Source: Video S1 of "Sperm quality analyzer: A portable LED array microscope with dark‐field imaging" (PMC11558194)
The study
The authors build a small, low-cost microscope lit by a programmable LED array, which can switch between several kinds of image contrast, and write software to track swimming human sperm and measure their motility.

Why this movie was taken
It is one of a set showing sperm under different LED illumination patterns; this one is bright field (BF), with a single LED lit in the centre of the array and a 10× objective. Semen samples came from a hospital reproductive medicine centre; sperm were purified by swim-up, diluted in fertilization medium and loaded into a counting chamber 10 µm deep. No stain or fluorescent marker is described; the grey levels are transmitted light. Single panel, 600 × 600 pixels, 28 frames. The printed clock runs from 0.03 to 0.93 s, about 0.03 s per frame. Scale bar 20 µm. The temperature and the donor's diagnosis are not stated for this movie.

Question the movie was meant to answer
How do sperm and their background appear in bright field, and how well can individual sperm be picked out and followed as they move?

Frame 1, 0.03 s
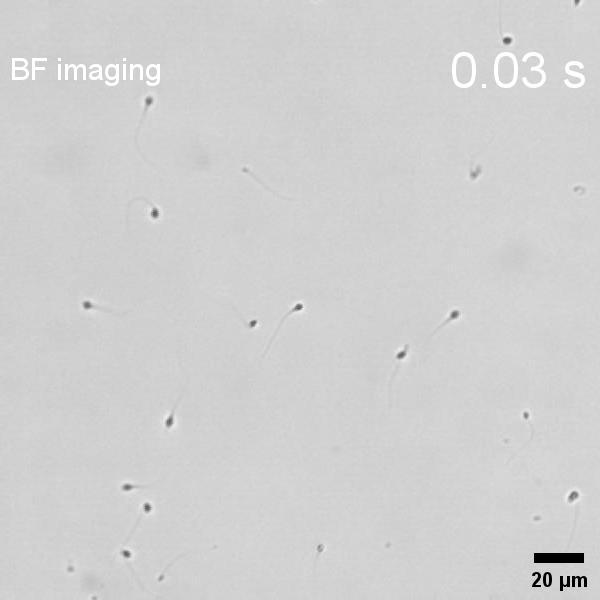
These are living human sperm, each a cell reduced to a DNA-packed head, a midpiece wrapped in mitochondria, and a flagellum. In sperm generally, dynein motors slide the microtubule doublets of the axoneme against one another, using ATP from glycolysis and mitochondrial respiration. That sliding becomes bending waves that travel toward the tail tip and push the cell head-first. Swim-up has already enriched for cells able to swim, and the 10 µm chamber keeps them in a thin layer, with room for the head to roll but little for vertical escape. The movie will test whether unstained cells can be followed individually through less than a second of swimming.

At 0.03 s about nineteen sperm point in many directions. Most lie well apart; a few near the lower left lie within 10–20 µm of one another, but nothing suggests a shared orientation or clumping. Their dense, compact heads, roughly 3–4 µm long here, refract and scatter enough light to stand out. The flagella are much thinner and mostly fade before their full length, which in human sperm is about 50 µm. Some tails are nearly straight; one arches sharply back from its head. These may be different phases of the beat, but a single frame cannot separate a live bend from a fixed tail defect, or show which cells are swimming.

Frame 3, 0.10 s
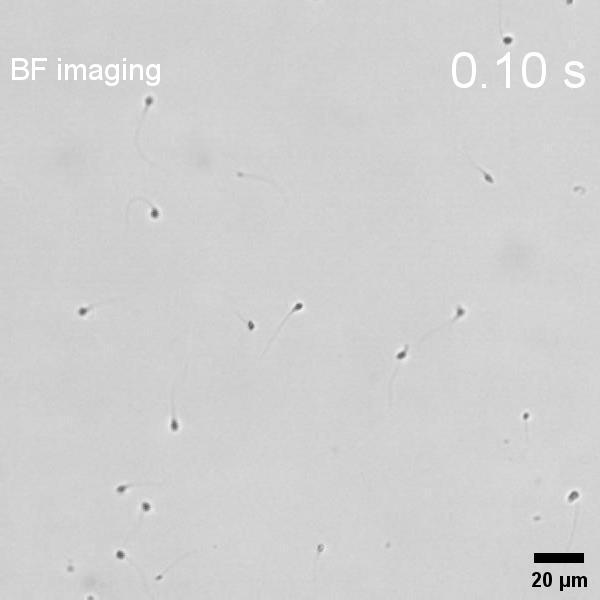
The population now divides into swimmers and non-progressing cells. In about 0.07 s several heads advance 2–3 µm, with the flagellum trailing, while its base swings across the axis of travel. In the swimmer nearest the left edge, the tail flips from one side to the other and the head yaws with it. At this scale viscosity outweighs inertia, so each flagellar bend is balanced at once by a head movement.

The fastest cell, at upper right, covers roughly 6 µm. Its head changes from a blurred, split outline to a thin curved sliver, then to an oval, probably because the flattened head rolls and is seen edge-on partway; tilt or focus could contribute.

Other heads stay put. The sharply arched tail keeps its shape, which favours a fixed bend over a passing beat phase. By contrast, a cell at lower right changes its tail curvature with almost no head displacement, so a stationary head does not prove an inactive axoneme.

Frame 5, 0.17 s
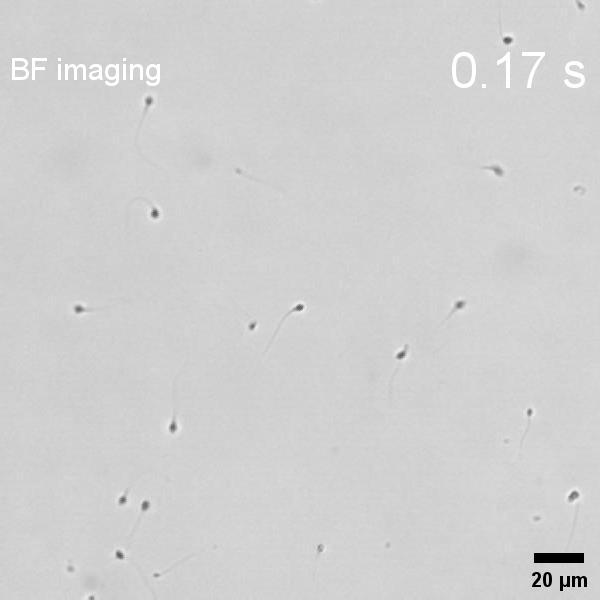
The swimming cells turn flagellar bending into sideways head motion as well as forward travel. Near the lower left, one sperm moves its head about 4 µm while its tail base turns from across to well up behind it. Most of that motion is a swing across its long axis, probably the recoil from a bend starting near the neck.

The fast cell at upper right advances about 4–5 µm net, first sideways, then forward. Its split, blurred outline returns at 0.13 s, so a rapid swing during the exposure now competes with rolling as the explanation.

Slow cells are also beating: the central sperm's head shifts well under 1 µm while its tail goes from nearly straight to bent behind the head. A small-headed cell at lower right flexes its tail and moves about 2 µm, so two or three frames cannot reliably separate weak swimmers from non-progressing cells. The arched cell remains fixed in shape and place, strengthening the case for a static bend.

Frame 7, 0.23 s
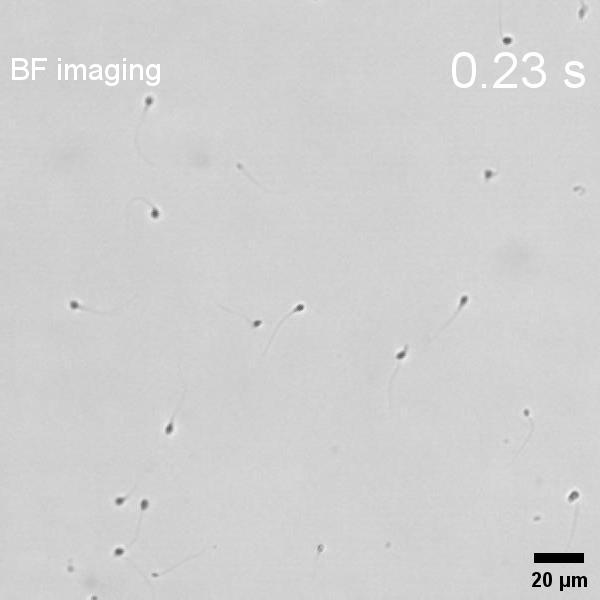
The fast cell at upper right has stopped making headway and is turning. Its head shifts less than 2 µm by 0.20 s, then nearly 4 µm back, while its outline shrinks to a compact, high-contrast spot and the short projection beside it switches from one side to the other. If that projection is the tail base, the neck has bent sharply; a high-amplitude bend, as in hyperactivated sperm, is one guess. A head tilted toward end-on would look much the same and fits better with most of the flagellum being out of sight. Rolling could also contribute; free-swimming human sperm commonly rotate about their long axis [PMC10729817].

Steadier swimmers show how a beat yields a zigzag path. The sperm at mid-right moves about 1.5 µm sideways, then about 2 µm forward, its head realigning with the tail. The left-edge cell's head moves about 2.5 µm, but only about 1.6 µm of that is forward, because the head swings as the tail changes sides.

The small-headed cell at lower right bows its tail into a C while its head shifts just over 1 µm sideways, a largely recoil-like movement. The central sperm's bend, just behind the neck at 0.17 s, has spread farther back along the tail by 0.23 s while its head hardly moves, so it looks like a moving bend in an active flagellum rather than a fixed kink. The arched cell remains fixed.

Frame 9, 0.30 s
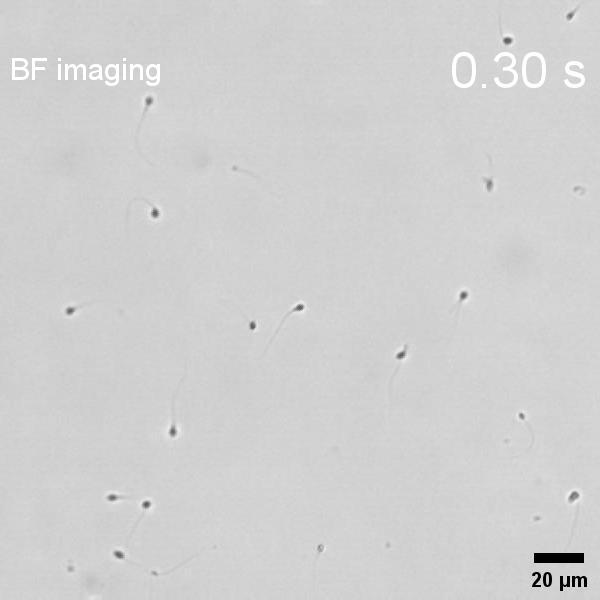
The fast cell at upper right is moving again, and its clearer outline helps explain the odd shape in the last note. By 0.27 s its head has advanced 3–4 µm, with the tail directly behind it, then nearly stalls and blurs again at 0.30 s, with a projection to one side. The mid-right swimmer's tail also looks forked here, so a flagellum sweeping during exposure probably accounts for much of the split outline. That weakens my sharp neck bend and hyperactivation guess.

Other beats vary in how much they propel. At the top right corner, a sperm's head swings 4–5 µm, mostly sideways, passing through a smeared zigzag at 0.27 s before it resolves pointing along a new heading. The left-edge cell moves nearly 3 µm as its tail flips sides, about 2 µm of it forward. Just left of the central cell, a neighbour's head swings about 2 µm sideways and partly backward while rotating, recoil without clear progress. The central sperm's bend leaves the visible tail, which is straighter than at 0.23 s. The small-headed lower-right cell curls its tail further. The arched cell's head and tail base remain fixed.

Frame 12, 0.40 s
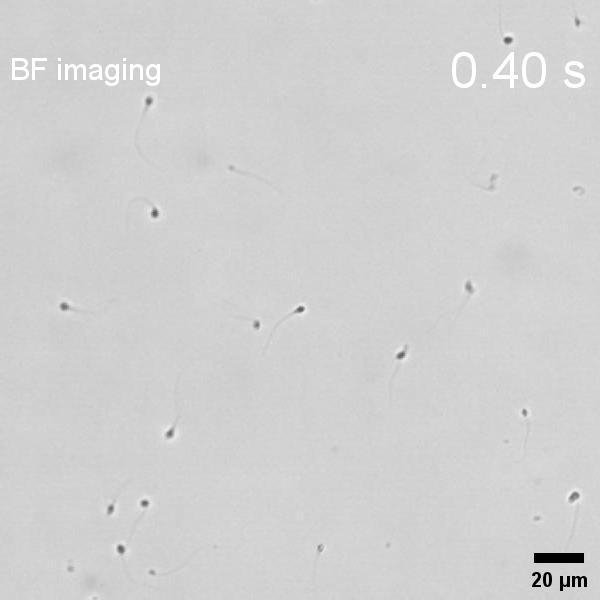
The fast cell at upper right is spending its beat on side-to-side swinging rather than travel. Its head slips back, advances 2–3 µm by 0.37 s as a compact oval with the tail straight behind, then swings back and sideways, ending only 1–2 µm from its start. In the last 0.03 s its visible tail base turns by more than 45° and its outline breaks into a faint zigzag, so sweep during exposure, perhaps with rolling, remains likely. Such wide, inefficient beating again makes hyperactivation possible, but not established.

The mid-right swimmer converts its beat better: it drifts sideways, then steps forward nearly 3 µm, netting about 4 µm in 0.1 s. The lower-left sperm repeats its swing, its tail turning from across to up behind the head as the head moves 4–5 µm. The neighbour left of the central cell gains nearly 2 µm away from its tail, which only recovers the ground it lost in its last recoil.

Two slow cells show bends moving toward the tail tip. At lower right, the small-headed cell's C-shaped bend leaves the neck: by 0.37–0.40 s the proximal tail is nearly straight and a hook sits near the visible end. The central sperm forms a deep bow behind the neck, which starts to shift back along the tail. Travelling, probably dynein-driven bends fit both; a fixed defect does not. The arched cell's bend still does not change.

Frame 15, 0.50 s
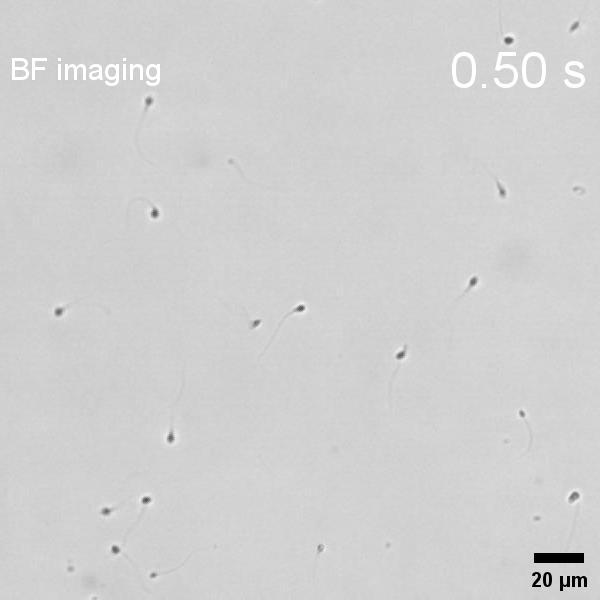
The fast cell at upper right is changing heading rather than swinging in place. By 0.43 s its tail is almost straight behind the head; the outline then blurs, and by 0.50 s a clear pear-shaped head points roughly 45° away. It nets nearly 5 µm, so its strong beat still propels it. An asymmetric bend could have steered it; hyperactivation remains only a guess.

The pale-headed cell at upper middle shows the force balance well: its nearly straight flagellum bends behind the neck as the head shifts steadily about 2.5 µm, mostly sideways. The top-right sperm swings about 3 µm one way, then back, while the left-edge cell advances about 3 µm. The neighbour left of the central cell slips back about 1 µm.

The small-headed cell at lower right forms a new C behind the neck about 0.2 s after its last one, so its slow beat repeats. The central sperm completes a cycle too: its bow runs out along the tail at 0.43 s, the tail is nearly straight at 0.47 s, and a new bend begins behind the neck by 0.50 s, all with little head movement. The arched cell is unchanged.

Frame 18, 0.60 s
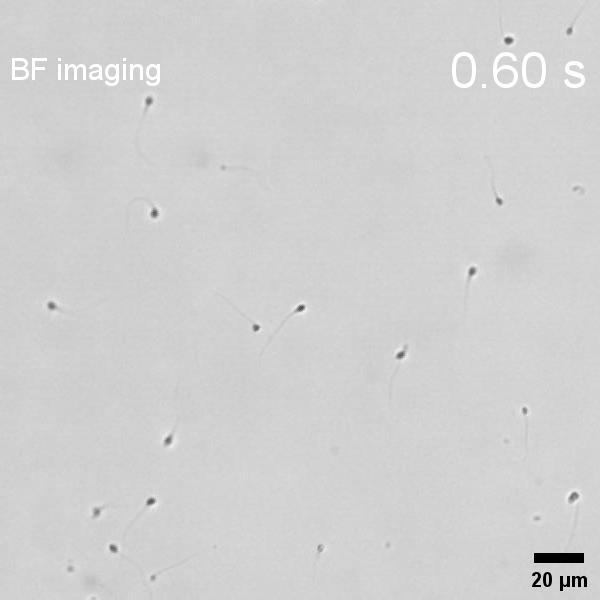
The fast cell at upper right appears to complete a large bend and recover within 0.1 s. It advances 1–2 µm by 0.53 s. At 0.57 s its visible flagellum forms a hook and its head swings about 3 µm sideways, smeared into a pale crescent. By 0.60 s the tail is nearly straight and the head has swung back, netting about 4 µm forward. Because the tail itself is resolved as a hook, strong bending is real and not just blur, though hyperactivation stays unproven.

The mid-right swimmer makes similar headway with far less swinging, near 35 µm/s forward. The left-edge cell's head covers nearly as much ground while its tail base flips sides, but only about 25 µm/s of that is forward. The pale-headed upper-middle cell straightens its flagellum, then bends it the other way, and its head swings about 4 µm; most of this is the return stroke, with about 2 µm of forward gain, so it is zigzagging forward slowly.

The small-headed cell sends its bend out to a hook near the visible end and straightens behind it, and the central sperm bows deeply at 0.53 s, shifts the curve back by 0.57 s and straightens by 0.60 s. Both beats repeat while their heads gain almost nothing. The arched cell stays put.

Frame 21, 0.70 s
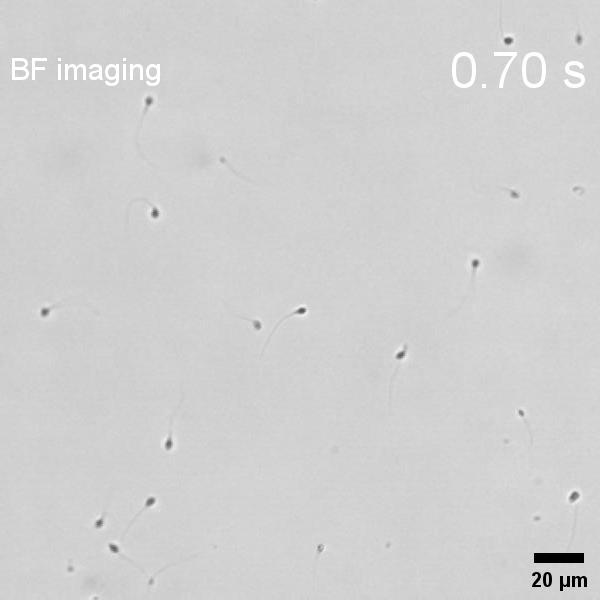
The fast cell at upper right makes another large bend-and-recovery, this time combined with a sharp swing of its body axis. Its head slips back 2–3 µm as the outline breaks into a zigzag, then jumps about 5 µm by 0.67 s, pointing some 70–80° from its 0.60 s heading with the tail straight behind. By 0.70 s the head has turned partly back, netting nearly 7 µm. The top-right sperm shows a similar smeared phase as its tail base changes sides, so strong beating is not unique to one cell.

The left-edge cell goes through another tail flip and gains about 3 µm forward, near 30 µm/s, while the mid-right swimmer goes about 2 µm sideways, then forward. The lower-left sperm repeats its 4–5 µm swing, its tail again turning up behind it about 0.24 s after the last time.

The central cell bows its tail again while its head shifts only about 1 µm, its fourth deep bow at intervals close to 0.15 s, so a regular active beat is well supported. The small-headed cell also re-bends behind the neck, on its own rhythm of about 0.2 s; the arched one does not.

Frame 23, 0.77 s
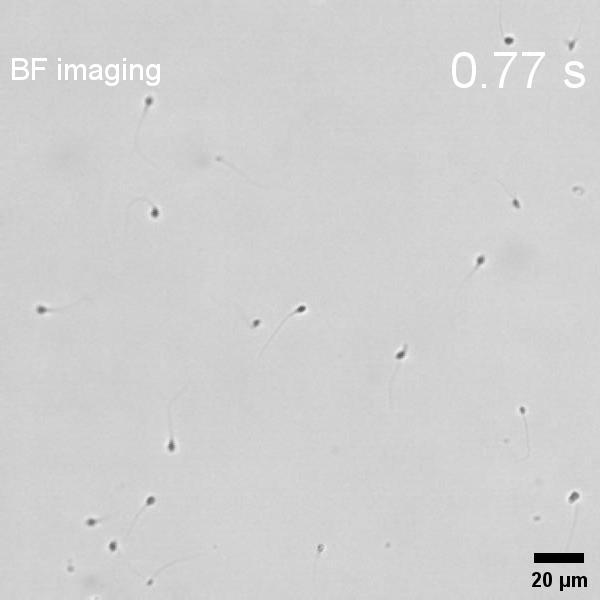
Several flagella again show bends away from the neck, consistent with bending waves travelling toward the tip. The small-headed cell keeps its head within about 1.5 µm while its proximal tail straightens and a hook appears near the visible end, the same sequence as in its two previous beats. The central sperm's bow also passes back along the tail, which is nearly straight by 0.77 s. The sperm left of centre, above the lower-left group, shows a straight tail base with a bend farther back, advancing just over 1 µm. Faint distal tails can drift in and out of focus, but the repeated order of these shapes argues for real propagation.

The fast upper-right cell passes through another smeared crescent and emerges with its tail straight behind, turned about 30° and nearly 4 µm farther on. The lower-left sperm swings its tail from above to directly behind and moves about 3 µm; with the opposite swing before it, these alternating strokes make a wide zigzag that carries the cell forward. The mid-right swimmer holds about 35–40 µm/s; the left-edge cell slows to roughly 25 µm/s while its tail curvature reverses. The arched cell stays fixed.

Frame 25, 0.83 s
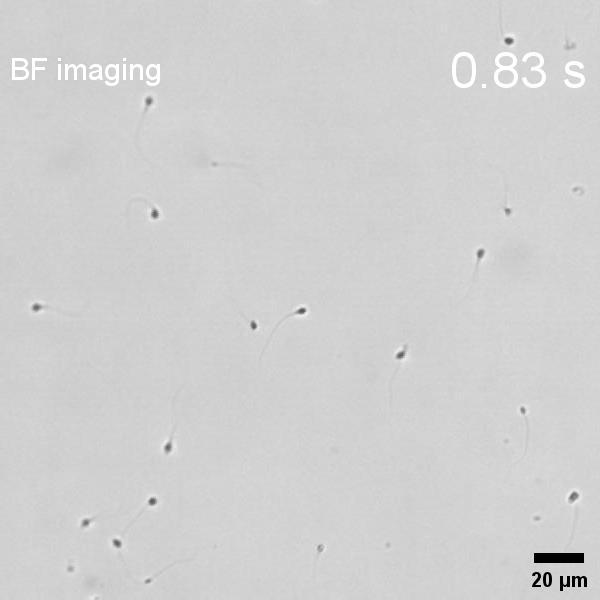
New bends are starting at the neck while older ones run out along the tail, as expected of waves travelling to the tip. In the sperm left of centre, the bend seen at 0.77 s is still there but sits toward the end of the visible tail, and the tail base now slants the other way as the head shifts about 1.4 µm, so two opposite curves share one flagellum. The small-headed cell's hook fades at the far end of its tail, leaving a shallow bow that starts nearer the neck.

The fast upper-right cell first swings 4–5 µm sideways as a smeared crescent, then steps 2–3 µm forward with its tail straight behind, having turned some 35–40°. The top-right sperm makes a similar smeared swing, but its head goes about 2 µm out and mostly back.

The pale-headed cell holds its head nearly still until 0.80 s, then shifts about 2–3 µm, mostly sideways, as its tail base rotates. The mid-right and lower-left swimmers keep roughly 35–40 µm/s. The central cell bows again with about 1 µm of head movement; the arched cell stays fixed.

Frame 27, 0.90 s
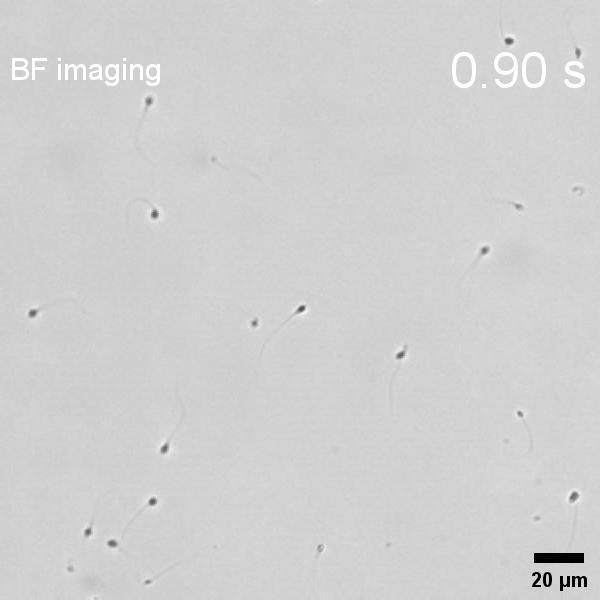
Successive bends are still moving tailward, and the central cell again shows this clearly: its deep bow gives way to a straight proximal tail with the curve farther back, while its head shifts less than 1 µm. The sperm left of centre now carries a bend of the opposite sense to the one at 0.77 s, about 0.13 s later. That is the other half of its beat, not the same bend returning, and its head advances about 1.4 µm. The small-headed cell's tail likewise straightens near the neck, but its head slips nearly 2 µm, partly tailward.

The fast upper-right cell again turns through a smeared phase, nets 4–5 µm and ends roughly 70° from its earlier heading, tail behind. The top-right sperm's smeared swing resolves into about 4 µm of head-first progress, so its beat does propel it.

The lower-left sperm's tail swings up behind it for the fourth time, at intervals averaging about 0.24 s, which suggests roughly 4 beats per second unless beats were missed between frames. The mid-right swimmer slows to near 30 µm/s while reorienting; the arched cell stays fixed.

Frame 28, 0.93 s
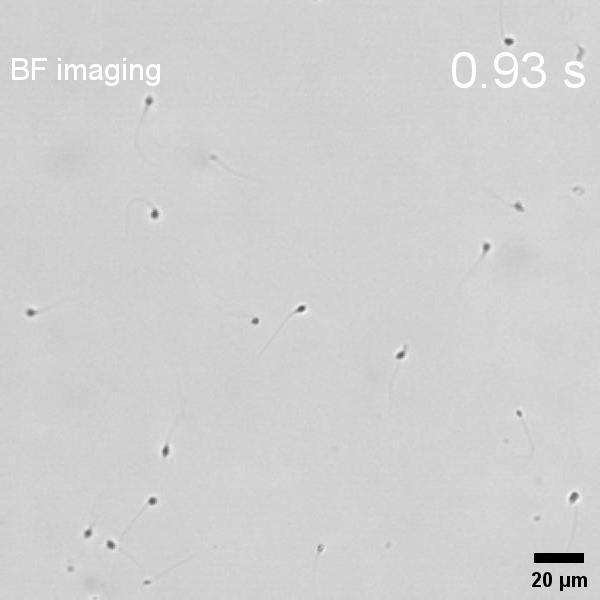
The slow beaters continue to pass bends toward their tail tips. The central sperm's tail, which still curved in its far part at 0.90 s, is now nearly straight while its head holds still. The small-headed cell's curve has shifted toward the visible end, with under 1 µm of head movement.

The fast upper-right cell enters another stalled, smeared phase, its head barely displaced but its tail rotated behind it. The top-right sperm also breaks into a zigzag outline. The mid-right swimmer steps about 1.5 µm, back near 45 µm/s for this one frame, and the left-edge cell gains about 1 µm as its tail straightens. The arched cell stays fixed, so its axoneme is probably inactive or locked.

Over 0.9 s the tail bases of seven cells kept regular rhythms: about 4 Hz in the lower-left and pale-headed sperm, 4.5–5 Hz in the left-edge, left-of-centre and small-headed ones, 6 Hz in the central one and 7 Hz at mid-right. Missed beats are unlikely to explain this. A beat near 25 Hz seen at 30 frames per second would also look like 5 Hz, but its bends would seem to run toward the head, and the bends that can be traced run toward the tip. The rates are low for human sperm: about 20 Hz was measured in tethered cells [PMC5680276], but about 6–7.5 Hz in unstimulated ones, doubling with CO2 [PMC2991337]. A cool stage or weak activation could explain a slow beat, but neither is reported here.

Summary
These sperm swim because dynein-driven sliding in the axoneme bends the flagellum. Viscous drag turns the bending waves into thrust, and the head recoils sideways. From 0.03 to 0.93 s the population ranged from swimmers through in-place beaters to immobile cells. By endpoint positions, the mid-right swimmer made about 30 µm (33 µm/s), the lower-left cell about 24 µm (27 µm/s) and the left-edge cell about 23 µm (25 µm/s). The upper-right cell I called fast moved its head along the longest path, about 82 µm/s, but netted only about 22 µm, because swings, stalls and turns consumed much of its movement. Pale-headed and left-of-centre cells progressed more slowly, about 13–15 µm/s.

The tail bases beat regularly, at about 4 Hz in the lower-left and pale-headed cells, 4.5–5 Hz in the left-edge, left-of-centre and small-headed cells, 6 Hz in the central cell and 7 Hz at mid-right. Bends repeatedly formed behind the neck and moved toward the tip, clearest in the small-headed and central cells, and already visible by 0.40 s. The central cell went through this cycle about every 0.15 s with about 1 µm of net travel. Its left neighbour ended within 2 µm of its start, and the small-headed cell within 3 µm. About six cells, including the arched one, hardly moved.

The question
Partly answered. In bright field, sperm heads appear as compact dark bodies on a nearly uniform grey background, and at this low density most can be picked out and followed by eye from 0.03 to 0.93 s. Flagella are faint and usually fade before the tip. The pale head at upper middle has only about a third of the contrast of a typical head, and rounded debris could be mistaken for heads. Rapid beating smears the head and tail base: the upper-right cell loses about two-thirds of its contrast at 0.13, 0.40 and 0.63 s, and the top-right cell smears at 0.93 s, where the clock text also interferes. Thirty frames per second resolves the slow rhythms here, but not the fastest sweeps within a beat. The movie shows no tracks and no comparison illumination, so it cannot establish software accuracy or bright field's relative performance.

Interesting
1. Vigorous beating does not ensure travel: the upper-right cell swings and turns widely, yet nets less than the steadier mid-right swimmer. Its low straightness (net travel about 0.3 of its path) resembles hyperactivation, but its path speed of about 82 µm/s falls well short of the 150 µm/s used as one cut-off in human sperm at 60 frames per second [PMC13299526]. An asymmetric beat is therefore at least as plausible. The difference is clear; the cause is uncertain. Imaging above 200 frames/s, with calcium reporting and CatSper inhibition, would test this.

2. The central cell, its left neighbour and the small-headed cell beat without much net progress, probably not all for one reason. The central cell keeps one of the quicker rhythms, but its tail swings far less than the left-edge swimmer's, which favours a weak wave. The neighbour's head swings 2–3 µm, as much as in some cells that progress, so a tether to the glass is a reasonable guess there. Coated chambers, or gentle flow to test for tethering, combined with flagellar tracing, would separate these.

3. The arched flagellum keeps its shape throughout. A midpiece defect or locked axoneme is plausible, but death is too. Immobility is well supported over 0.9 s; the mechanism is a guess. A viability dye, then electron microscopy or demembranation with ATP reactivation, could distinguish lost energy from structural failure.

